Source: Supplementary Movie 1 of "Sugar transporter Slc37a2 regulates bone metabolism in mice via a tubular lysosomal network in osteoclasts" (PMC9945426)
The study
The authors look for membrane proteins of secretory lysosomes in osteoclasts, the large multinucleated cells that digest bone, and study one candidate, the transporter Slc37a2, in cultured mouse osteoclasts and in knockout mice.

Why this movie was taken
It is part of the basic description of Slc37a2 in live cells. Osteoclasts grown from mouse bone marrow monocytes (BMMs) were microinjected with plasmid for emGFP-Slc37a2 (green in all panels) and imaged by confocal microscopy, apparently on glass. A: with cortactin-dtTomato (red; cortactin is an actin-associated protein). B: with LysoTracker (magenta; acidic compartments); an osteoclast and a BMM are labelled. C: with mCherry-VAMP7 (red; lysosome-related organelle marker), as separate channels and merge. D: close view with Magic Red (magenta; cathepsin K activity). Green plus magenta overlap appears white; green plus red, yellow. Yellow dashed circles mark nuclei. Frames 3.9 s apart; total duration not stated. Scale bars 10 µm (A-C) and 1 µm (D).

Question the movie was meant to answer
Where is Slc37a2 in a living osteoclast, what do the labelled structures look like and do over time, and how does the signal relate to each marker?

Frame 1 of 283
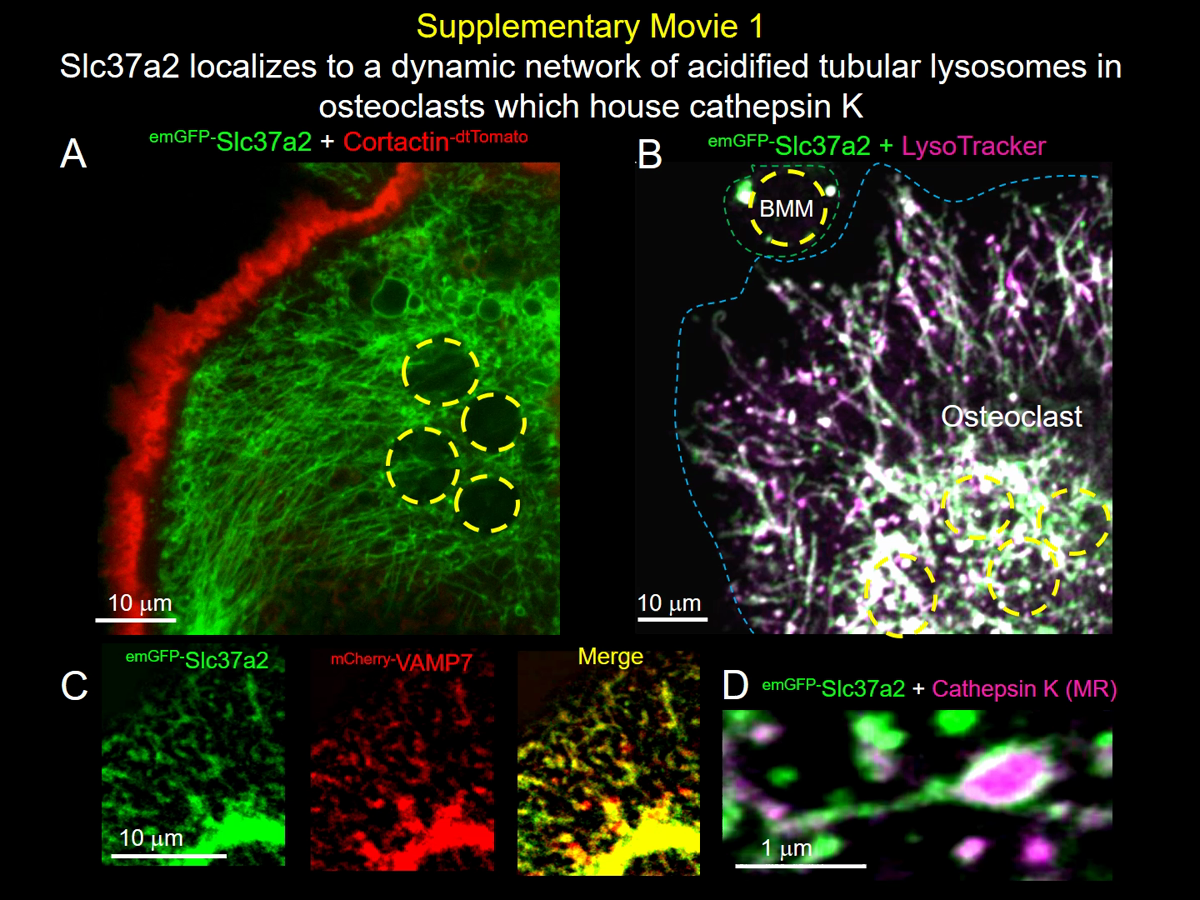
The osteoclast digests bone with secretory lysosomes, which in bone-resorbing cells are known to fuse with the ruffled border and release acid and cathepsin K beneath the cell. Slc37a2, a member of a sugar-phosphate transporter family, is followed here to see which of these membranes carry it and how they behave.

At the start, the osteoclast already holds Slc37a2 in a branching tubular network. Long tubules fan from the nuclear region toward the edge, probably along microtubules, though none are labelled. They stop largely short of the cortactin-rich peripheral band, consistent with the podosome belt osteoclasts build on glass. Slc37a2 also outlines round vacuoles near the nuclei, as expected of a protein in their limiting membrane. The neighbouring BMM has only a few compact spots, so the extended network may come with differentiation, although one cell cannot establish that.

LysoTracker overlaps many tubules and the crowded perinuclear organelles, so much of the network is acidic; some acidic spots carry little Slc37a2. VAMP7 largely shares the network, supporting a lysosome-related identity. At close range, Slc37a2 membrane surrounds a swelling filled with Magic Red product and continues into a thin tubule, placing cathepsin K activity in the lumen. A single frame cannot show movement or secretion.

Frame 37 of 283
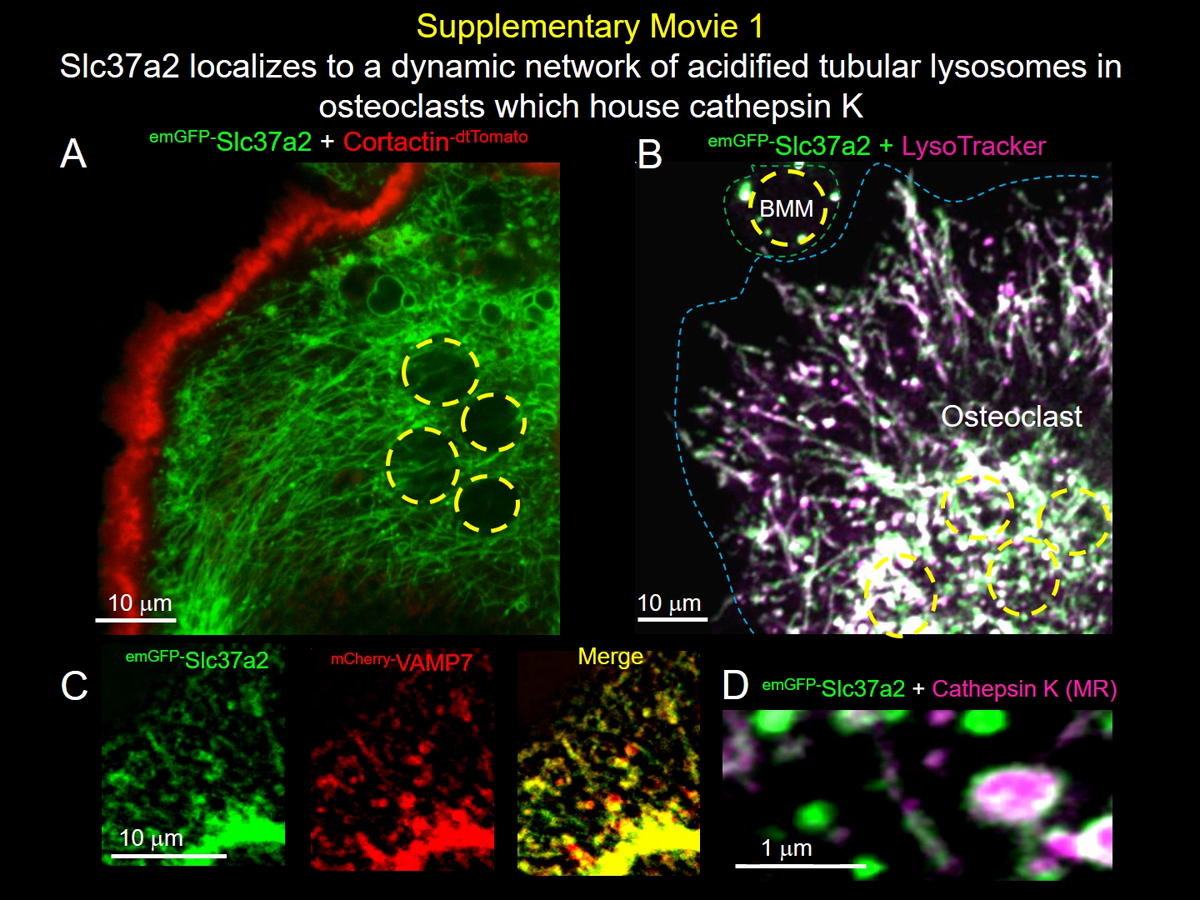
The osteoclast keeps its Slc37a2 network in place while remodelling the individual tubules, as expected if motors pull lysosomal membrane along tracks and fission and fusion reshape it. Tubules near the LysoTracker-labelled cell's edge bend, change reach and cross in new patterns, yet stay acidic, so remodelling does not noticeably cost them their pH gradient.

At close range, the cathepsin K-positive swelling loses its long tubule. The connection shortens, the body stretches, then it rounds up with its Magic Red product still inside. Retraction or fission would explain this, but the tubule could also have left the focal plane. Retained product argues against the swelling having emptied by secretion. A second body rich in both signals now lies close beside it, so this is not the only cathepsin K-active lysosome.

VAMP7 marks round organelles as well as strands, several with little Slc37a2, so the two proteins overlap without being identical. The cortactin belt narrows and shifts slightly outward, with most tubules still behind it. Just inside the belt, a dense Slc37a2-rich patch more than doubles in area, perhaps lysosomal membrane gathering near the edge. Vacuoles near the nuclei rearrange, and the BMM shows extra spots but no tubules.

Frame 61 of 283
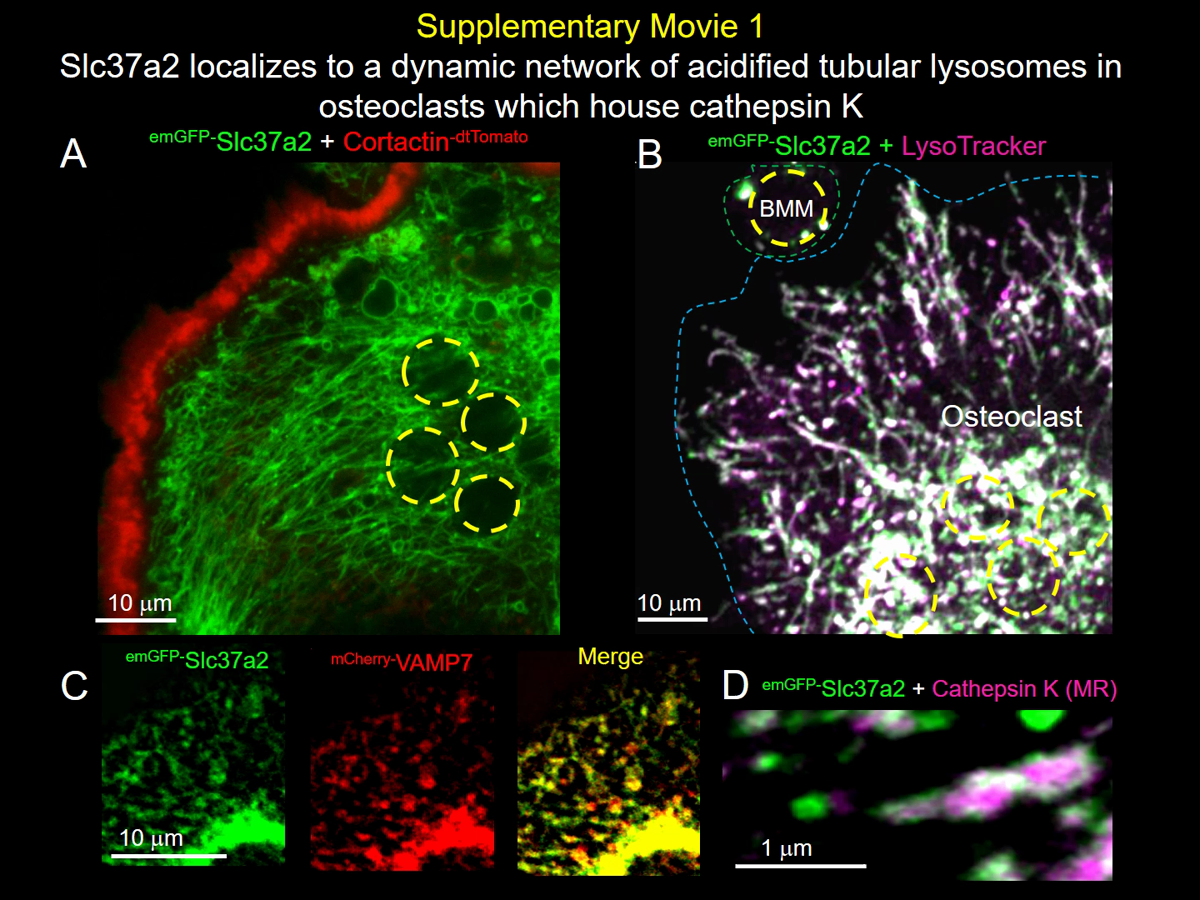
The cathepsin K-containing lysosome turns from a round body back into a tubule, so swelling and tubulation look like interchangeable shapes of one compartment. It first puts out a tapering extension, then becomes a broad, lobed body with Slc37a2 membrane running between patches of Magic Red product. After that lumpy stage it appears as a long, beaded tubule, its product-filled part about 1.6 µm long against 0.7 µm when round. The lobed stage could be fusion or tethering with a neighbour, which this resolution cannot separate. Motor pulling would explain the elongation, but this view is held for about six frames between images, so the speed cannot be read and rotation into the focal plane could contribute. Product stays inside in several foci, so the lumen keeps its cargo through the change.

Elsewhere, acidic tubules bend and curl near the edge of the LysoTracker-labelled cell while its perinuclear cluster persists. Round VAMP7 organelles poor in Slc37a2 remain near the dense region, so that mismatch lasts. The cortactin belt shifts slightly further outward with the Slc37a2 tubule front following, and the BMM still has only compact, mobile spots.

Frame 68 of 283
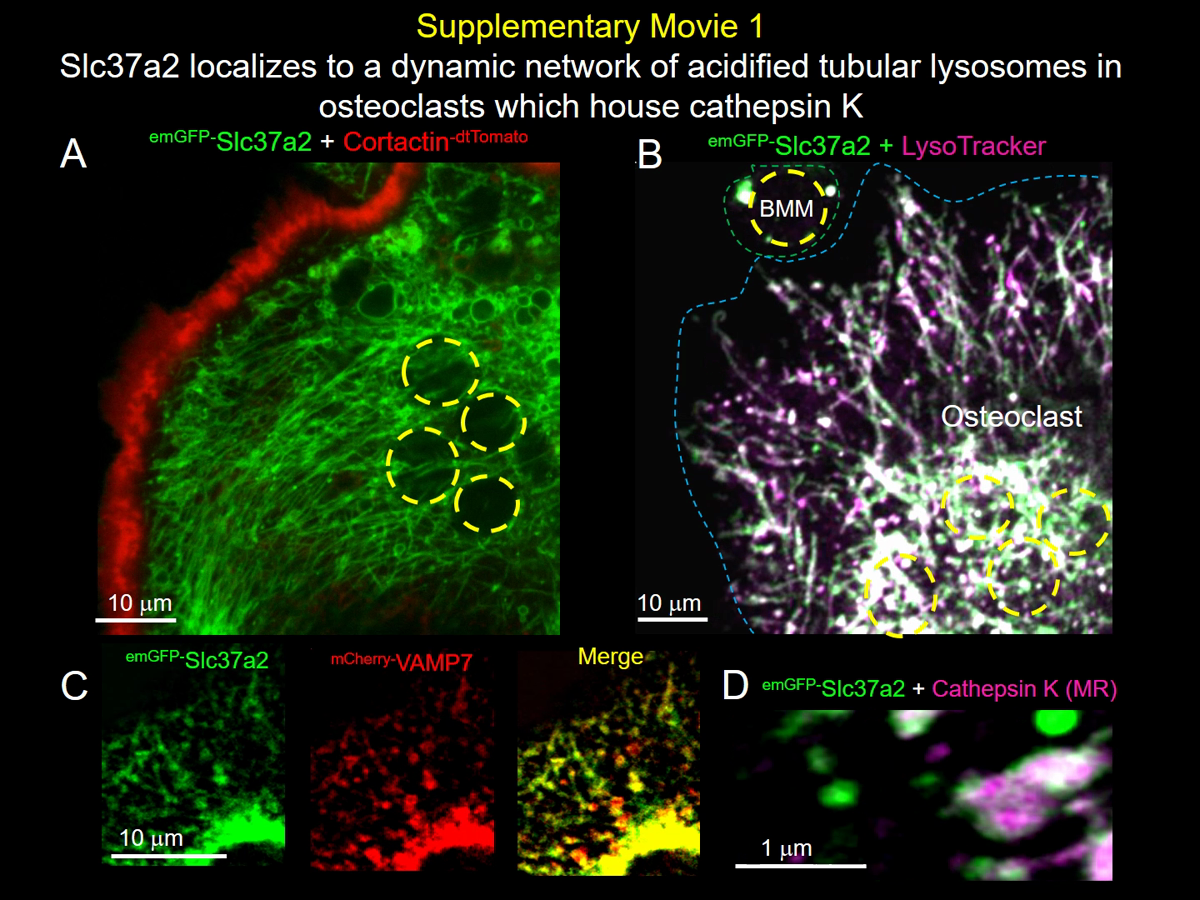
The cathepsin K-containing lysosome reverses again, from a beaded tubule to a broad, lobed body, which strengthens the idea that one compartment moves between shapes. Its Magic Red product remains, now in several patches enclosed by Slc37a2-positive membrane, so widening does not empty the lumen. The tubule may have shortened and widened as motor pull relaxed, or merged with a neighbour, and rotation through the focal plane could also contribute.

In the LysoTracker-labelled osteoclast, acidic tubules keep bending, with one hooked near the edge, until the whole network and the BMM's spots are replaced in a single step. The new arrangement is that of the opening frame, curled edge tubule included, so this sequence has restarted. The longer, thinner strands and loosened bundles are therefore not outward growth, and no redistribution of lysosomal membrane can be inferred from the switch.

Round VAMP7 bodies poor in Slc37a2 remain among strands shared by both proteins. The cortactin belt still bounds most tubules while both creep slightly outward, as expected if the network adjusts with a spreading edge.

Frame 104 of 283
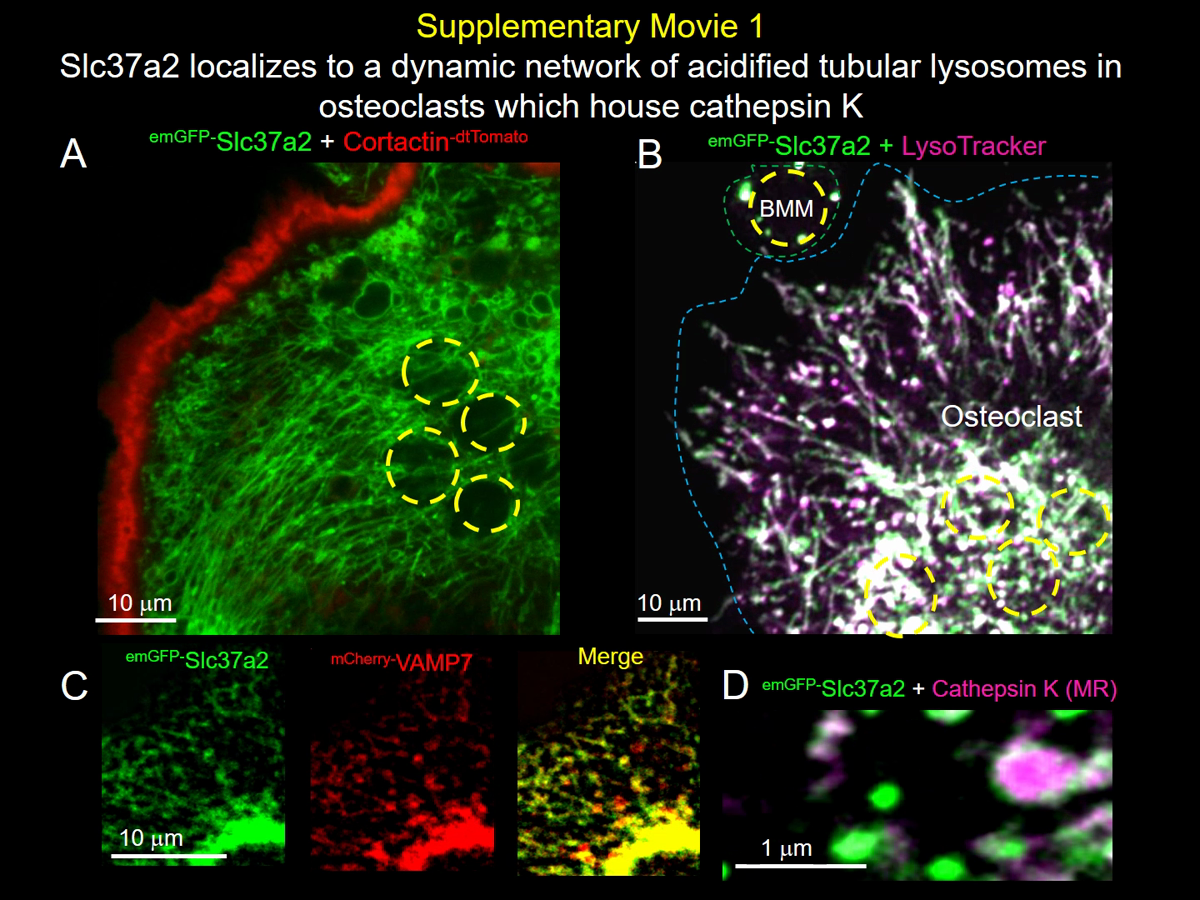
The cathepsin K-containing lysosome consolidates from a lobed body into a compact, rounded one, with its scattered Magic Red patches gathering into one bright core. Slc37a2 stays mainly around that core and along a tail that persists through most of the rounding. Relaxing tubule tension, or completed fusion between lobes, could bring the patches together; a shift in focus could also hide lobes. The bright core gives no sign of emptying. Nearby, small Slc37a2 bodies come and go, some with little Magic Red product, so Slc37a2 membranes probably differ in cargo or enzyme activity.

The LysoTracker view is on its second pass, so its acidic tubules aligning into radial strands repeat the opening stretch. VAMP7-rich round bodies stay close to their places among fine strands shared with Slc37a2, so the two forms coexist rather than one turning into the other.

The cortactin belt thins at its bend mainly because its inner edge moves outward, with no general retraction. The Slc37a2 tubule front follows by 0.5-0.8 µm, and the dense Slc37a2 patch behind the belt enlarges further, so membrane keeps pace with the edge. The BMM gains spots around its nucleus but no tubules, again as before.

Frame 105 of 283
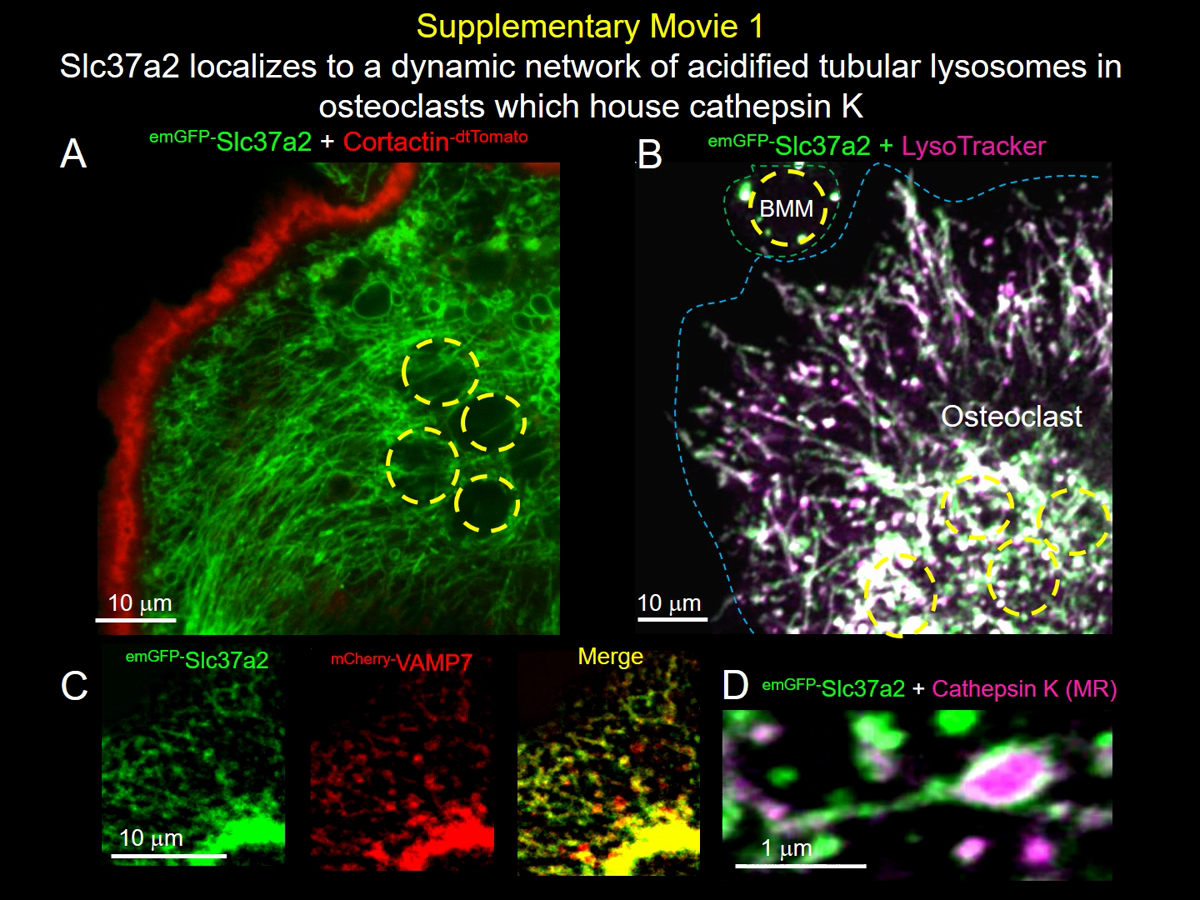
The cathepsin K-containing lysosome did not sprout this long tubule in one step. Its neighbours are all replaced at the same instant, and the swelling-plus-tubule arrangement is the one described at the start, so the close-up sequence has restarted. The switch therefore says nothing about the speed of tubulation, and the rounded body just before it is the end of that sequence.

The state itself is informative. Slc37a2 rims a swelling packed with Magic Red product and runs on into a tubule with much less product, as expected if a narrow tubule is mostly membrane with little lumen while the swelling holds most of the active enzyme's product.

The cortactin-labelled cell makes only one ordinary step. Its belt, vacuoles and tubules shift slightly from where they were and do not return to the opening arrangement, so its slow outward movement is still one continuous record. The LysoTracker and VAMP7 views show no new image here, so their stillness says nothing about how stable those lysosomal membranes are.

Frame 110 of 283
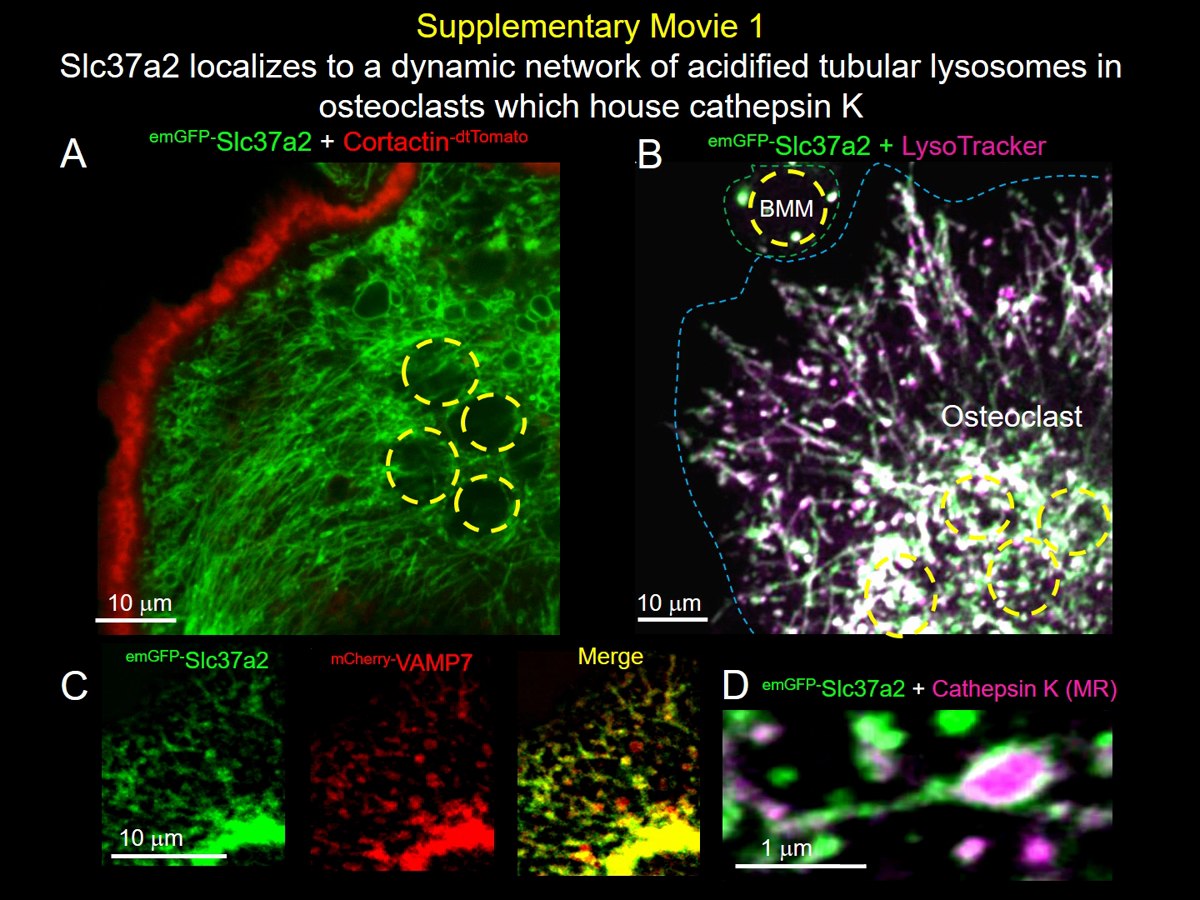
The osteoclast keeps the layout of its lysosomal network while individual tubules are remodelled, though the LysoTracker-labelled cell is still showing a second pass of its sequence. There, the main radial strands and perinuclear cluster stay in place while finer tubules between them shift, bend and change length. This suggests lasting tracks, probably microtubules, with motors, fission and fusion reworking the membrane along them, though movement out of focus could also remove a tubule from view. Tubules remain LysoTracker-positive as they change, so acidity persists. A clump of acidic bodies with little Slc37a2 near the periphery barely moves over these few images.

In the VAMP7-labelled cell, round VAMP7-rich bodies, some poor in Slc37a2, hold their positions while the finer shared strands rearrange around them. The larger bodies may be less mobile, or anchored. The BMM's spots shift slightly without forming tubules, and the cortactin belt holds its position.

The cathepsin K-containing swelling and its tubule are unchanged because this view shows one held image, so the stillness does not show a static lysosome.

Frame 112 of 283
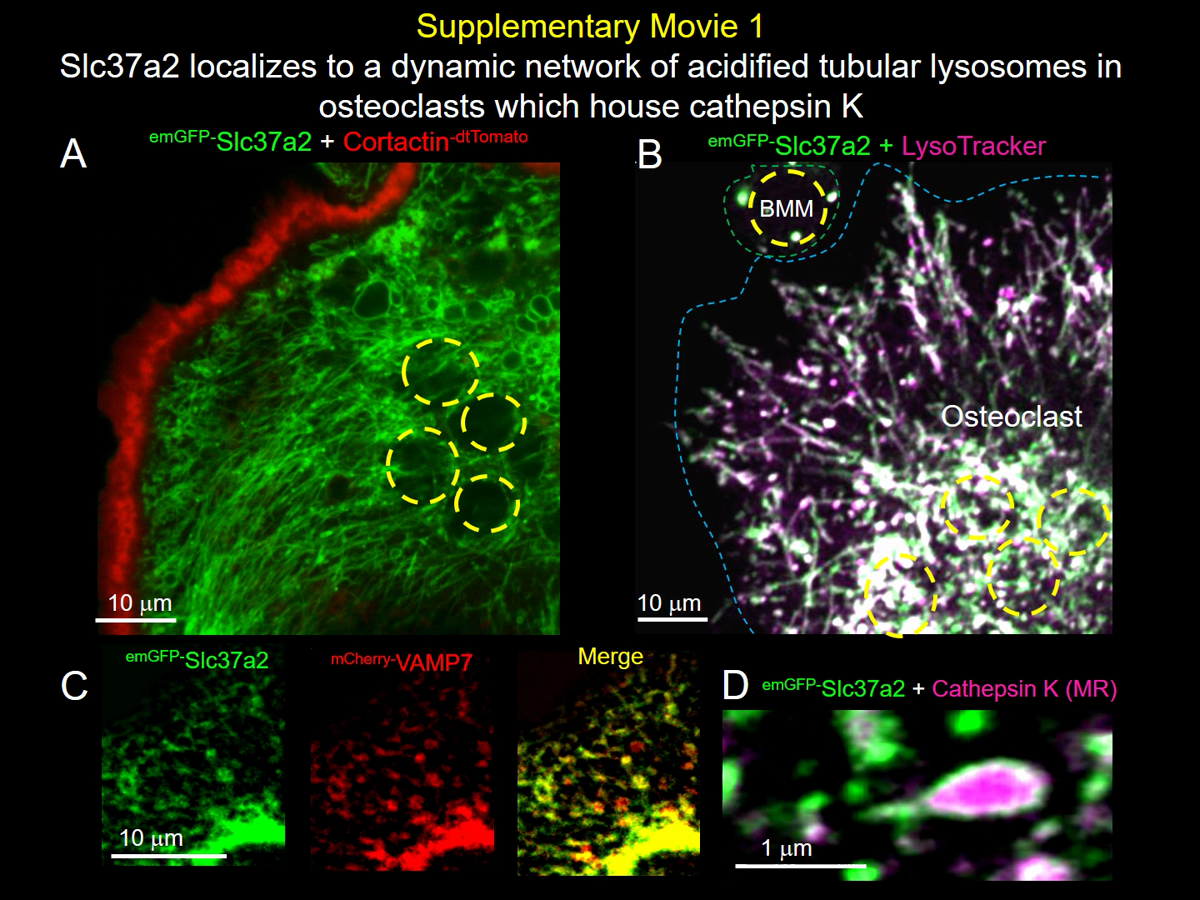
The cathepsin K-containing lysosome gives up most of its long tubule and becomes a more elongated body with a short tapering stub. Its lumen stays packed with Magic Red product inside a Slc37a2-positive rim, so the tubule's loss does not visibly cost it cargo. Small, separate Slc37a2 spots now lie near the former tubule's path, which fits the tubule breaking up by fission. The longer body would instead fit partial retraction, with tubule membrane drawn back in; both could occur together. Neighbouring bodies change in the same single step, so a focus shift remains possible and the speed cannot be read.

This is the early shortening of the tubule replayed, not independent evidence.

The VAMP7-shared network changes only slightly. The LysoTracker and cortactin views give no new image here, so they do not test whether the wider layout is stable.

